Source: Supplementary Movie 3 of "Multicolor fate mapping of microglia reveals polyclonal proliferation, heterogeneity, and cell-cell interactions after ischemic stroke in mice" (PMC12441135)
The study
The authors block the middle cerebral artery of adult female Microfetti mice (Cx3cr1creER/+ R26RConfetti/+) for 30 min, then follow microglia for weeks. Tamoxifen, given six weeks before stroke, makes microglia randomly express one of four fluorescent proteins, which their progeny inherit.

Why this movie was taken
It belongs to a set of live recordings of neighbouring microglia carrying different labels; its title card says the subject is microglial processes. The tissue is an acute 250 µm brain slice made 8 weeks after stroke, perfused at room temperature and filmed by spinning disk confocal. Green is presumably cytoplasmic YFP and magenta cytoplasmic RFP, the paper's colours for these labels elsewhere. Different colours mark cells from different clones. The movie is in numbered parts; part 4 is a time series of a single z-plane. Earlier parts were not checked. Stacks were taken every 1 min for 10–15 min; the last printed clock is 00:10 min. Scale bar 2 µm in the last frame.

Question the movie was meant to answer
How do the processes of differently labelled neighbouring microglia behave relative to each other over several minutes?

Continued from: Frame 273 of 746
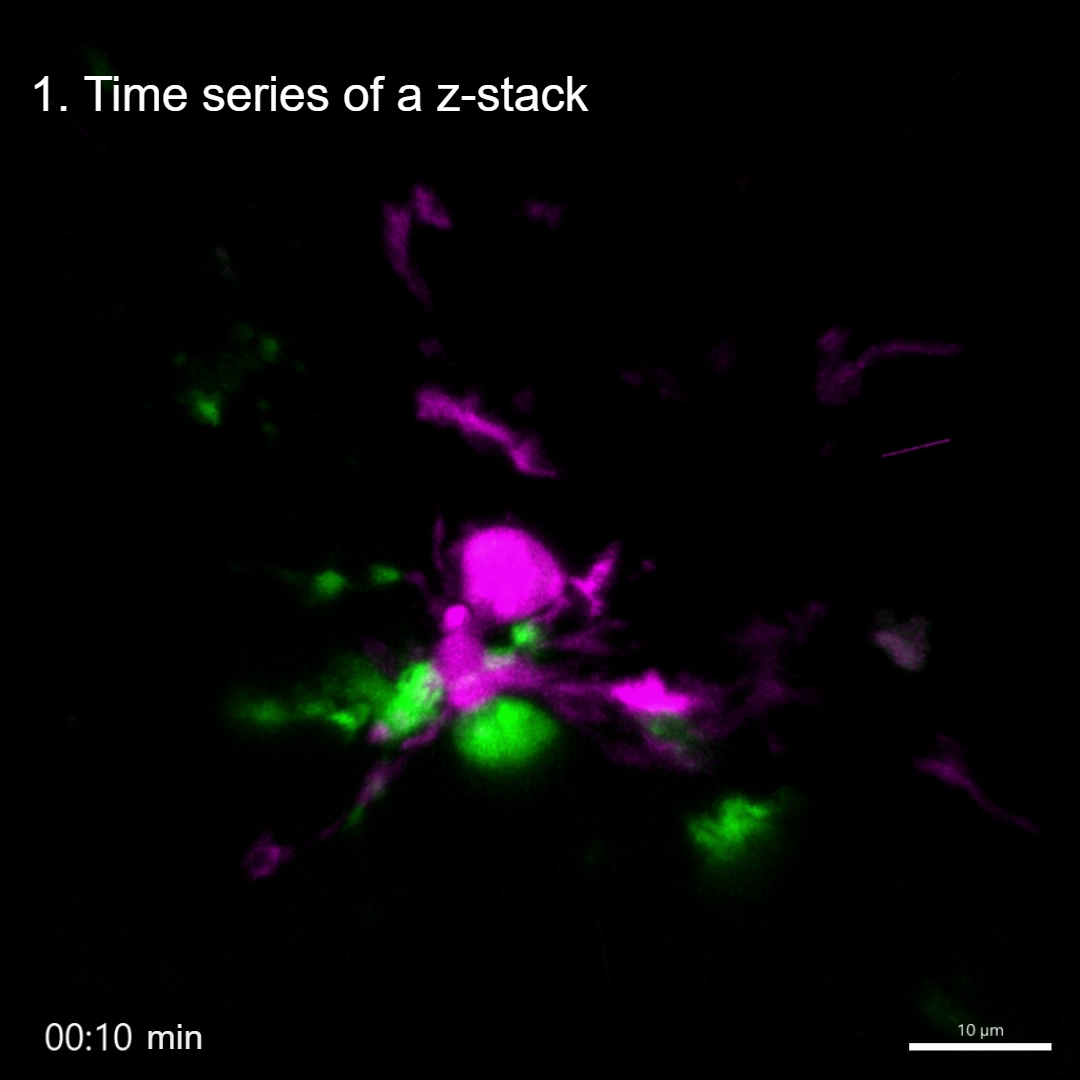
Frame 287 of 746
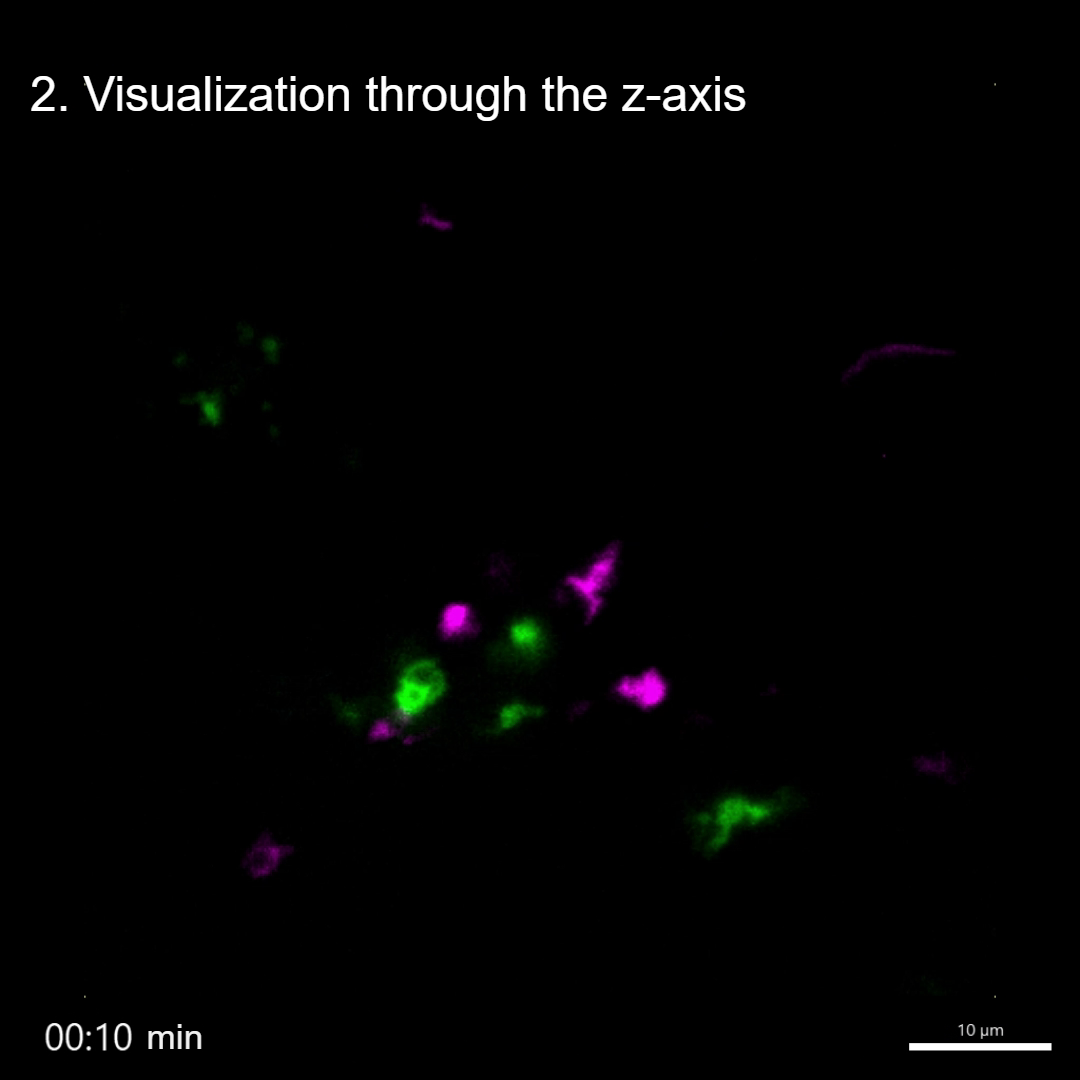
The microglia have not retracted: the clock still reads 10 min, and the view now steps through their depth, so the missing RFP soma and branches simply lie at other levels. In this optical section, the two clones' processes interleave but are mostly separate. YFP patches beside the RFP soma have no RFP branch around them, so at least some of the closeness in the flattened view came from different depths. The long RFP process must tilt, because its ring-shaped tip is here while its shaft and the remaining YFP patches along it are not. One candidate contact survives, where RFP pieces abut the lower edge of a YFP structure and the signals overlap slightly.

That YFP structure, about 4 µm across, encloses two dark spaces. Cytoplasmic YFP would be excluded from vacuoles or phagosomes, but a process looping around unlabelled tissue would look similar, and no labelled cargo is visible inside. Deeper or shallower sections should help separate these possibilities.

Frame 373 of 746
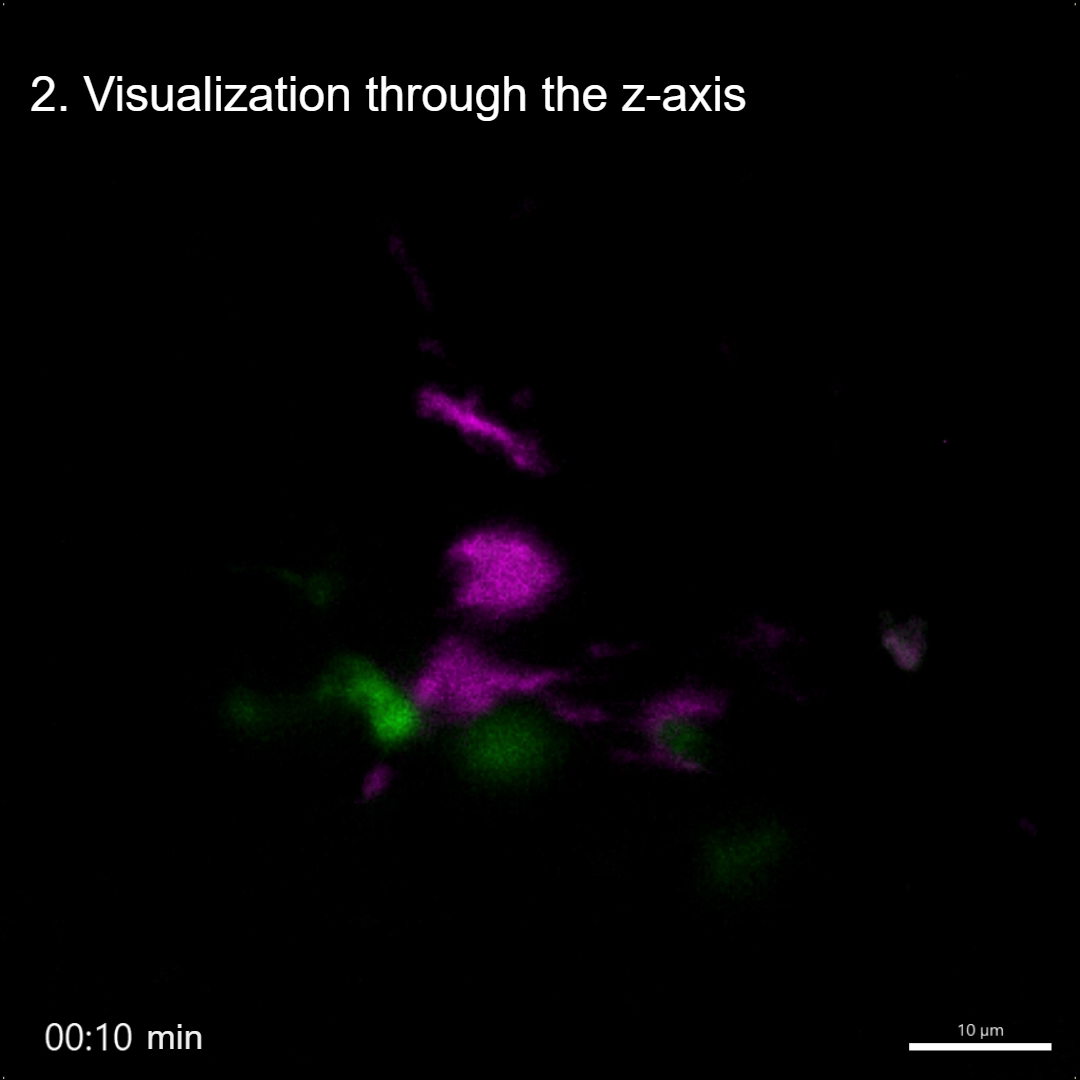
The two microglia really do meet within shared optical sections, so depth alone does not explain their closeness, as my last note partly suggested. At the level of the cell bodies, the RFP soma joins through a short neck to a thick branching hub. That hub wedges between a YFP branch and a smooth, rounded YFP body about 7 µm across, which supports its being a second soma. RFP and YFP also abut along the thin process below the hub, although membrane contact remains below the resolution.

Beside the YFP soma, one RFP branch opens into a C about 6 µm across around a YFP ending in the later sections. This could be wrapping or a phagocytic cup, but a still stack cannot show engulfment. The vacuole-like YFP structure becomes solid within a few sections, so its dark spaces are shallow pockets or vacuoles.

The clock stays at 10 min, so the appearing and fading cells reflect depth, not growth or label loss.

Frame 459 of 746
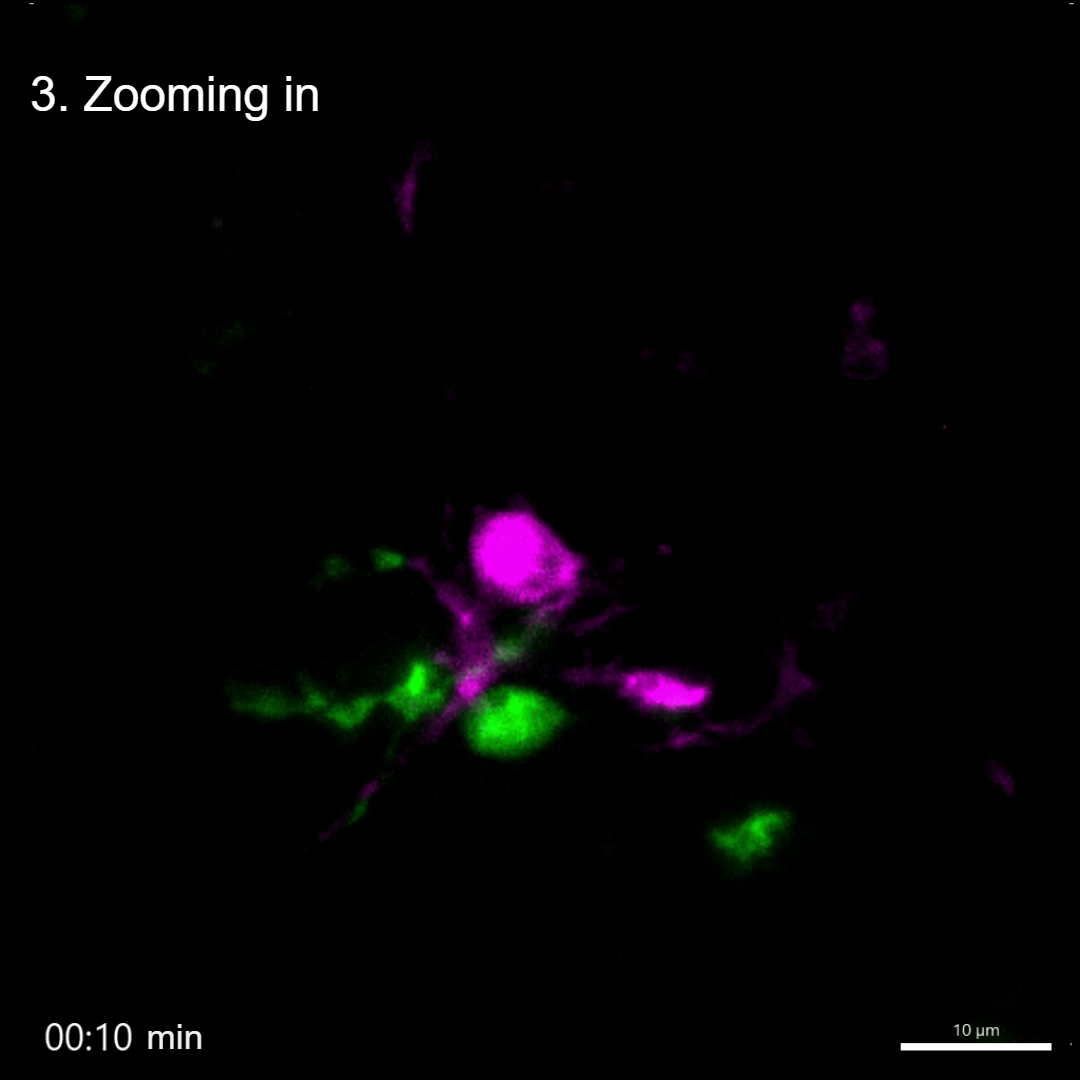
The scan through depth turns back here, so the same two cells are seen again in reverse order, ending at a level between their upper branches and the thick hub. The returning structures are therefore neither new depths nor movement, and the clock remains at 10 min. The second pass confirms that the clones' closeness involves several processes rather than one chance crossing.

As the RFP hub thins into separate branches, a faint YFP process reappears beneath the RFP soma and reaches the hub, where the signals overlap. In the earlier sections this YFP process was a bright pair of beads with little RFP around them, so here its part near the soma is mostly blurred from a neighbouring level, while the part at the hub shares this plane better. A YFP ending meets an RFP branch nearly tip to tip on the far side, and small YFP segments lie along the thin RFP process below the hub. YFP therefore kept some hold there at 10 min.

The C-shaped RFP branch becomes a dense bulb as the YFP ending fades, so RFP caps one side of that ending. This supports a pocket or cup, but not completed engulfment: the YFP ending is not seen sealed inside.

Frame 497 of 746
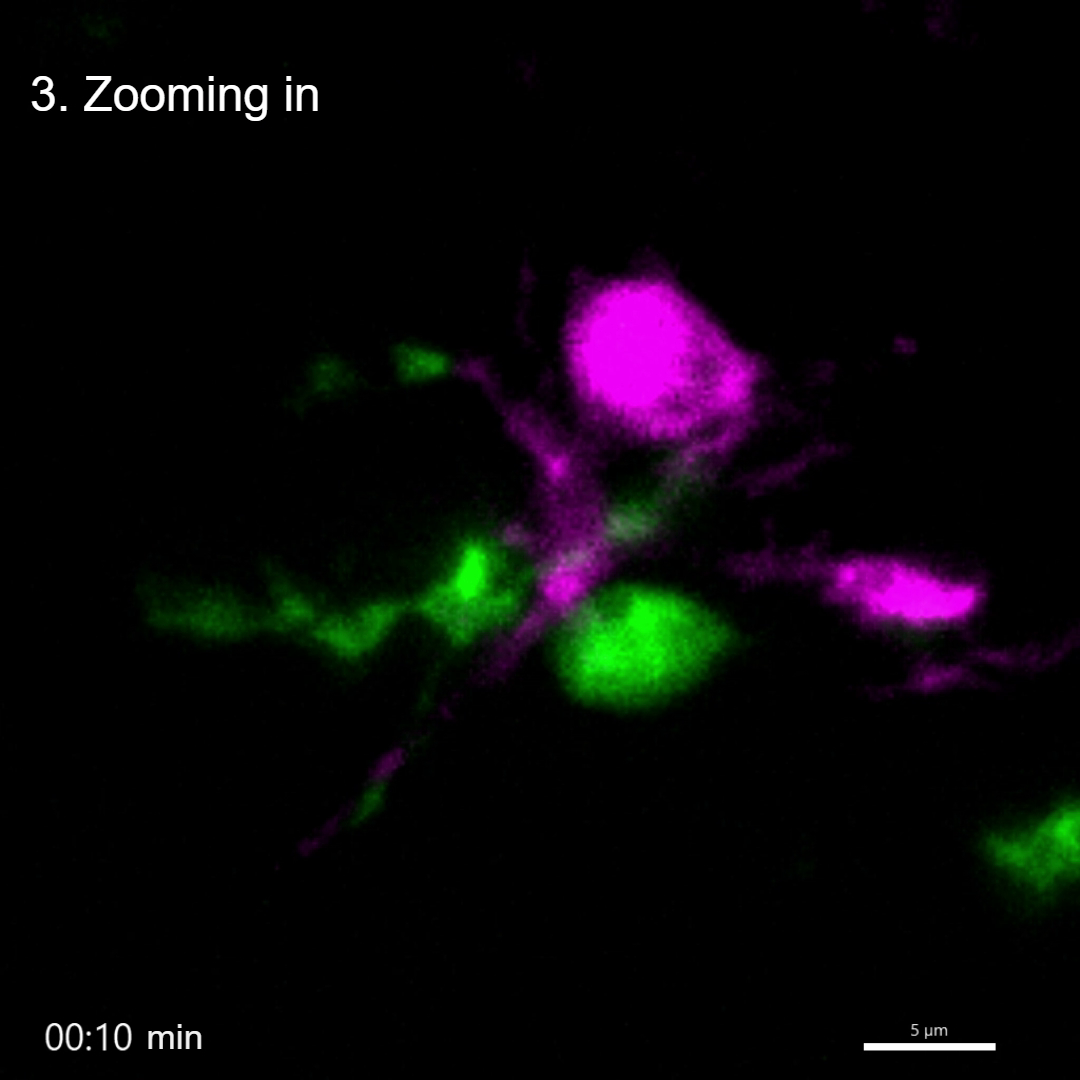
Neither microglia changes here: the clock stays at 10 min and the same optical section is simply enlarged, so this is the arrangement of the two cells at one moment and says nothing new about whether contacts last.

The closer view refines one contact. The faint YFP process beneath the RFP soma runs for about 5–6 µm in line with an RFP branch, with mixed signal at the hub and again near the soma. At the hub the two probably do share this level and run alongside. Nearer the soma, YFP was brightest in sections where it had little RFP beside it, so the mixed signal there is probably blur between levels. This weakly echoes the earlier YFP growth along an RFP branch, and both could be following an unlabelled axon or vessel.

The RFP soma has a dense core and a dimmer, mottled flank. The core is probably the nucleus, which soluble RFP can enter, and the flank is cytoplasm where organelles exclude it.

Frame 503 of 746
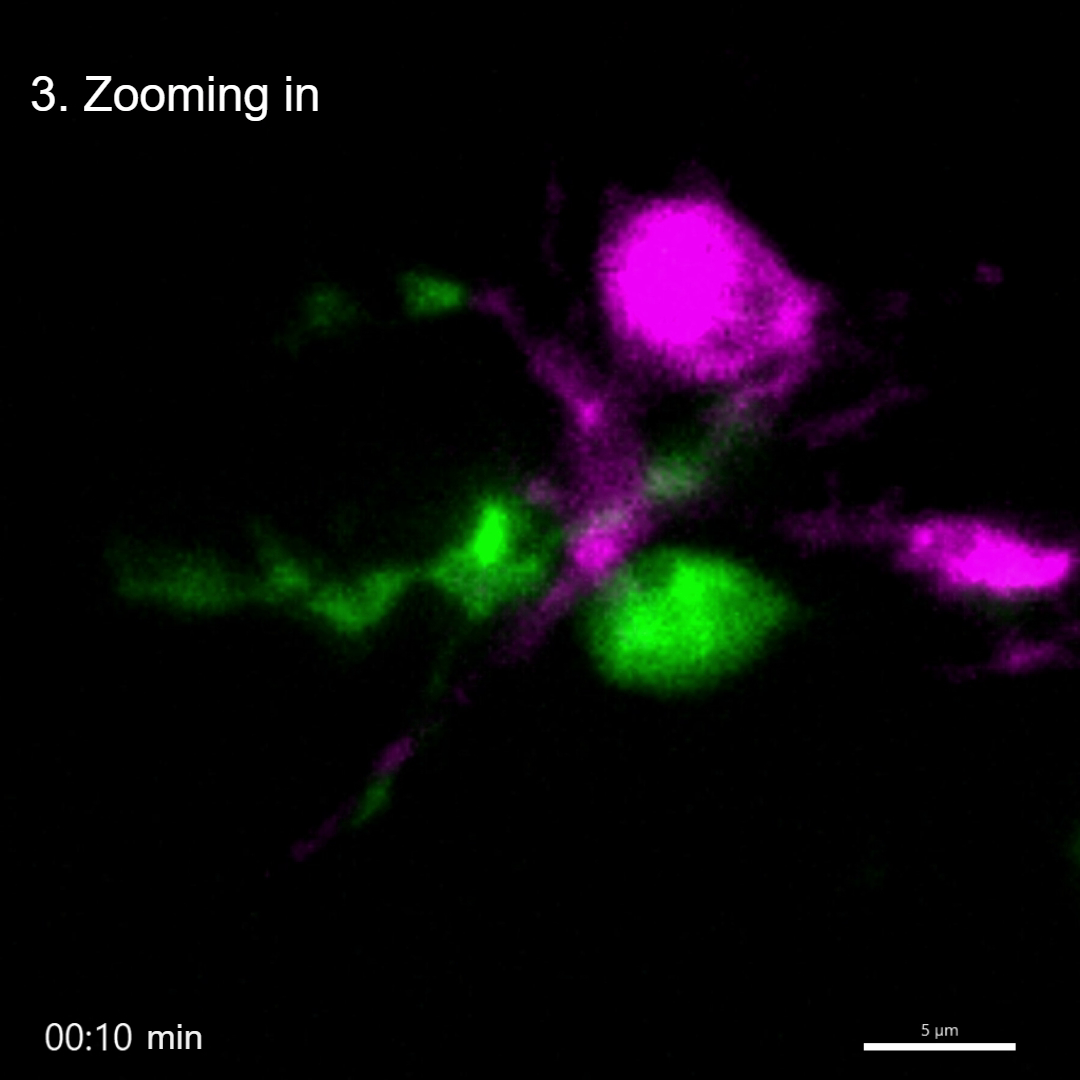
Neither microglia changes over this interval: the clock stays at 10 min and the same optical section is enlarged further, closing in on the thin process below the hub.

There, a YFP segment about 2 µm long sits beside a weak stretch between two RFP pieces, so the two clones' processes partly alternate along one line. Two fine processes winding around each other or tilting through this plane would look like this, as would two processes following a shared unlabelled track. One section cannot tell these apart, and only a time series can show whether the pair moves together.

The YFP soma has a dim notch, roughly 1–1.5 µm across, where it faces the RFP hub. The hub may be indenting it, although a vacuole or other organelle excluding YFP near the surface is equally plausible. Fine spikes about 1 µm long on the RFP branch leading to the bulb are probably filopodia, the type of protrusion that samples nearby tissue.

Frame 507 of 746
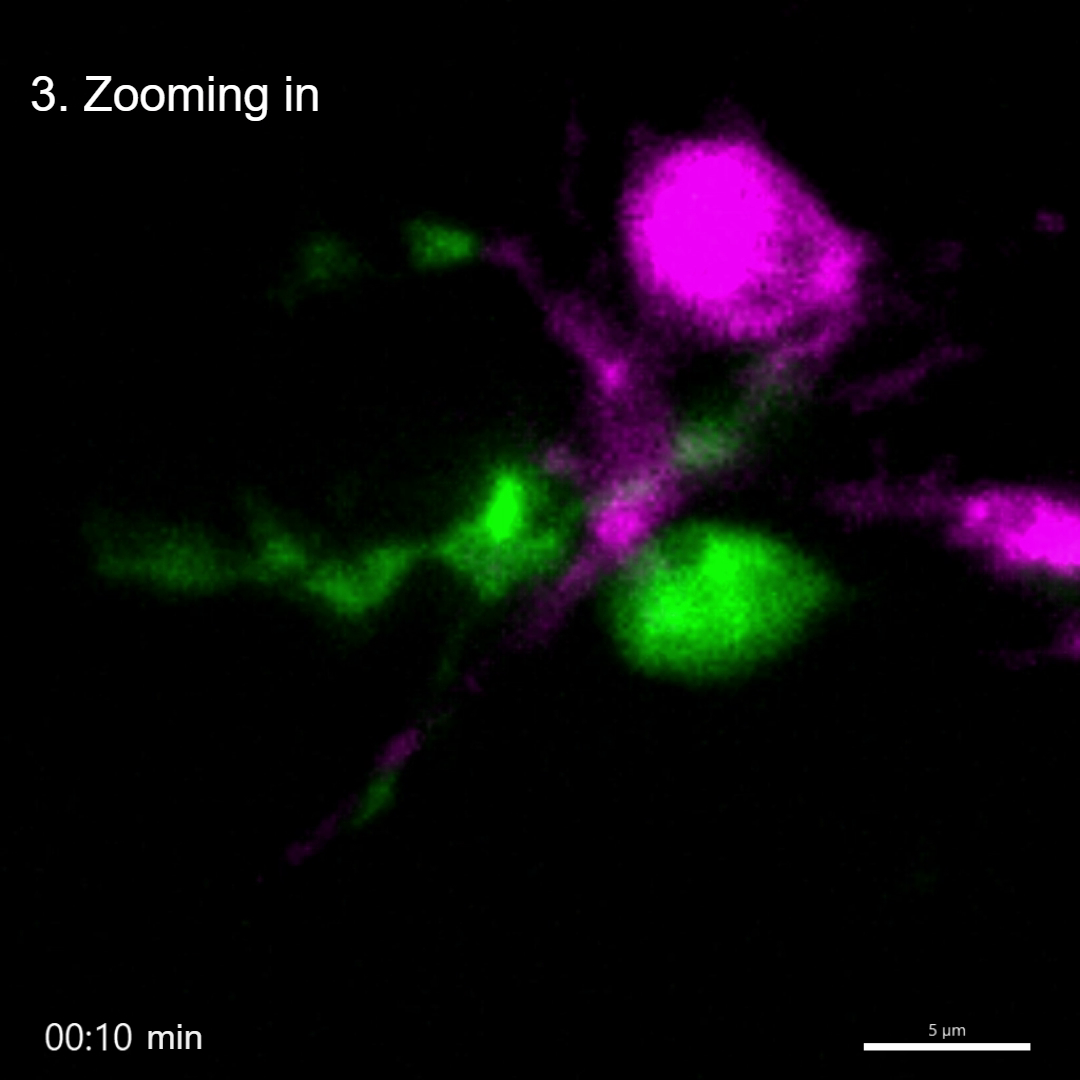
Neither microglia changes here. The clock stays at 10 min and the same optical section is only enlarged by about a tenth: the two cell bodies remain about 11 µm apart, centre to centre, and the YFP segment keeps its place between the RFP pieces of the thin process. The RFP bulb is leaving the edge of the view, not retracting. This still image adds no evidence on whether the contacts persist.

My earlier reading of the dense RFP core as the nucleus should be held more loosely. Confetti's RFP is known to be a tandem dimer near the size limit for easy diffusion through nuclear pores, and the signal here looks saturated, so the core could equally be the thickest part of the soma. A nuclear stain would settle it.

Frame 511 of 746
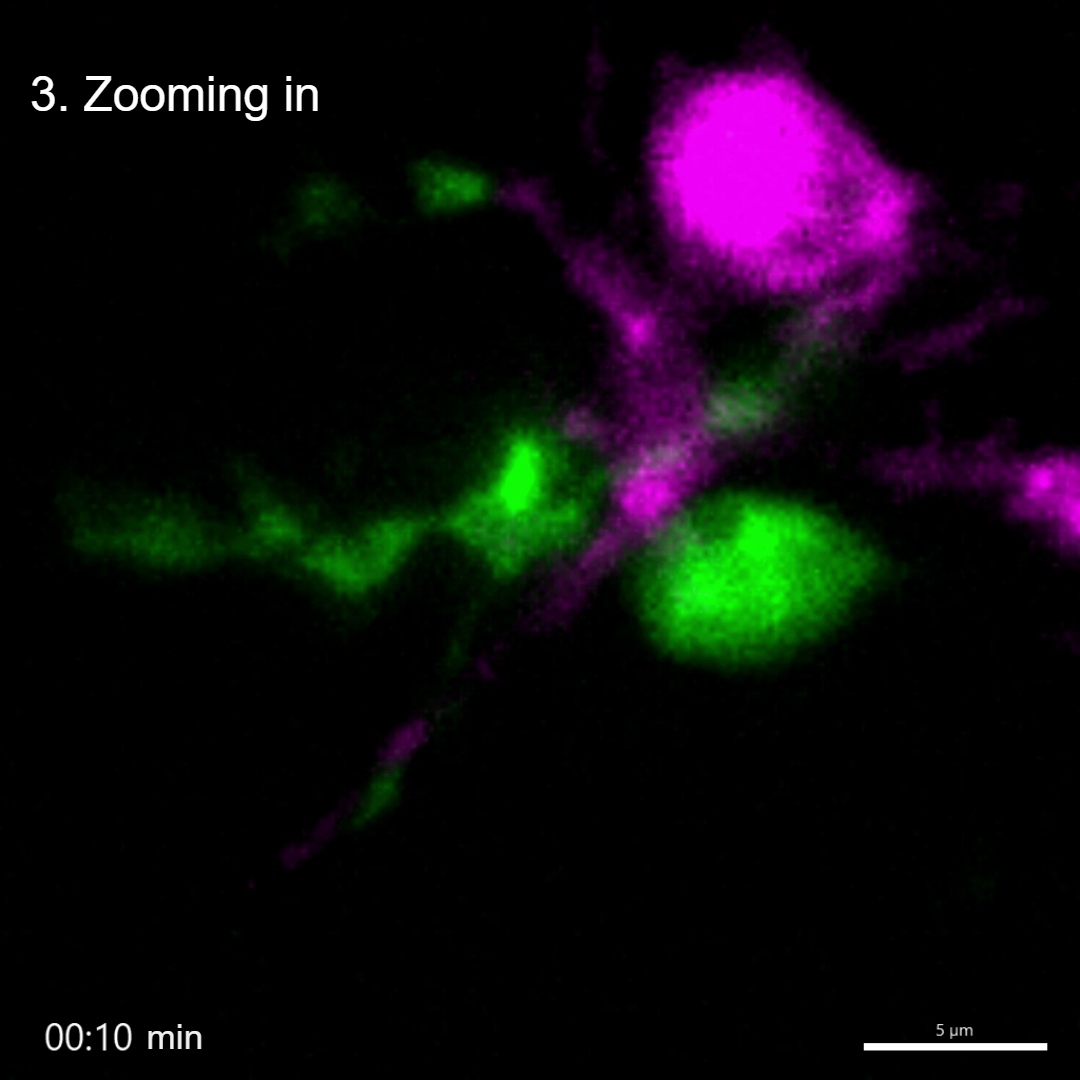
Neither microglia changes here. The clock stays at 10 min and the same optical section is enlarged by another tenth, while the two cell bodies remain about 11 µm apart, so the still image cannot show whether their contacts last.

The closer view does suggest where the YFP segment on the thin RFP process comes from. A faint YFP thread leaves the underside of the YFP branch beside the hub, slants toward the RFP process and meets its line just above the segment, about 6 µm along. The segment is therefore probably the far part of a living YFP process rather than a detached fragment, although the thread is near background and broken in places. If so, the two clones' processes start on different sides and converge onto one path, which fits following or a shared unlabelled track better than a simple crossing.

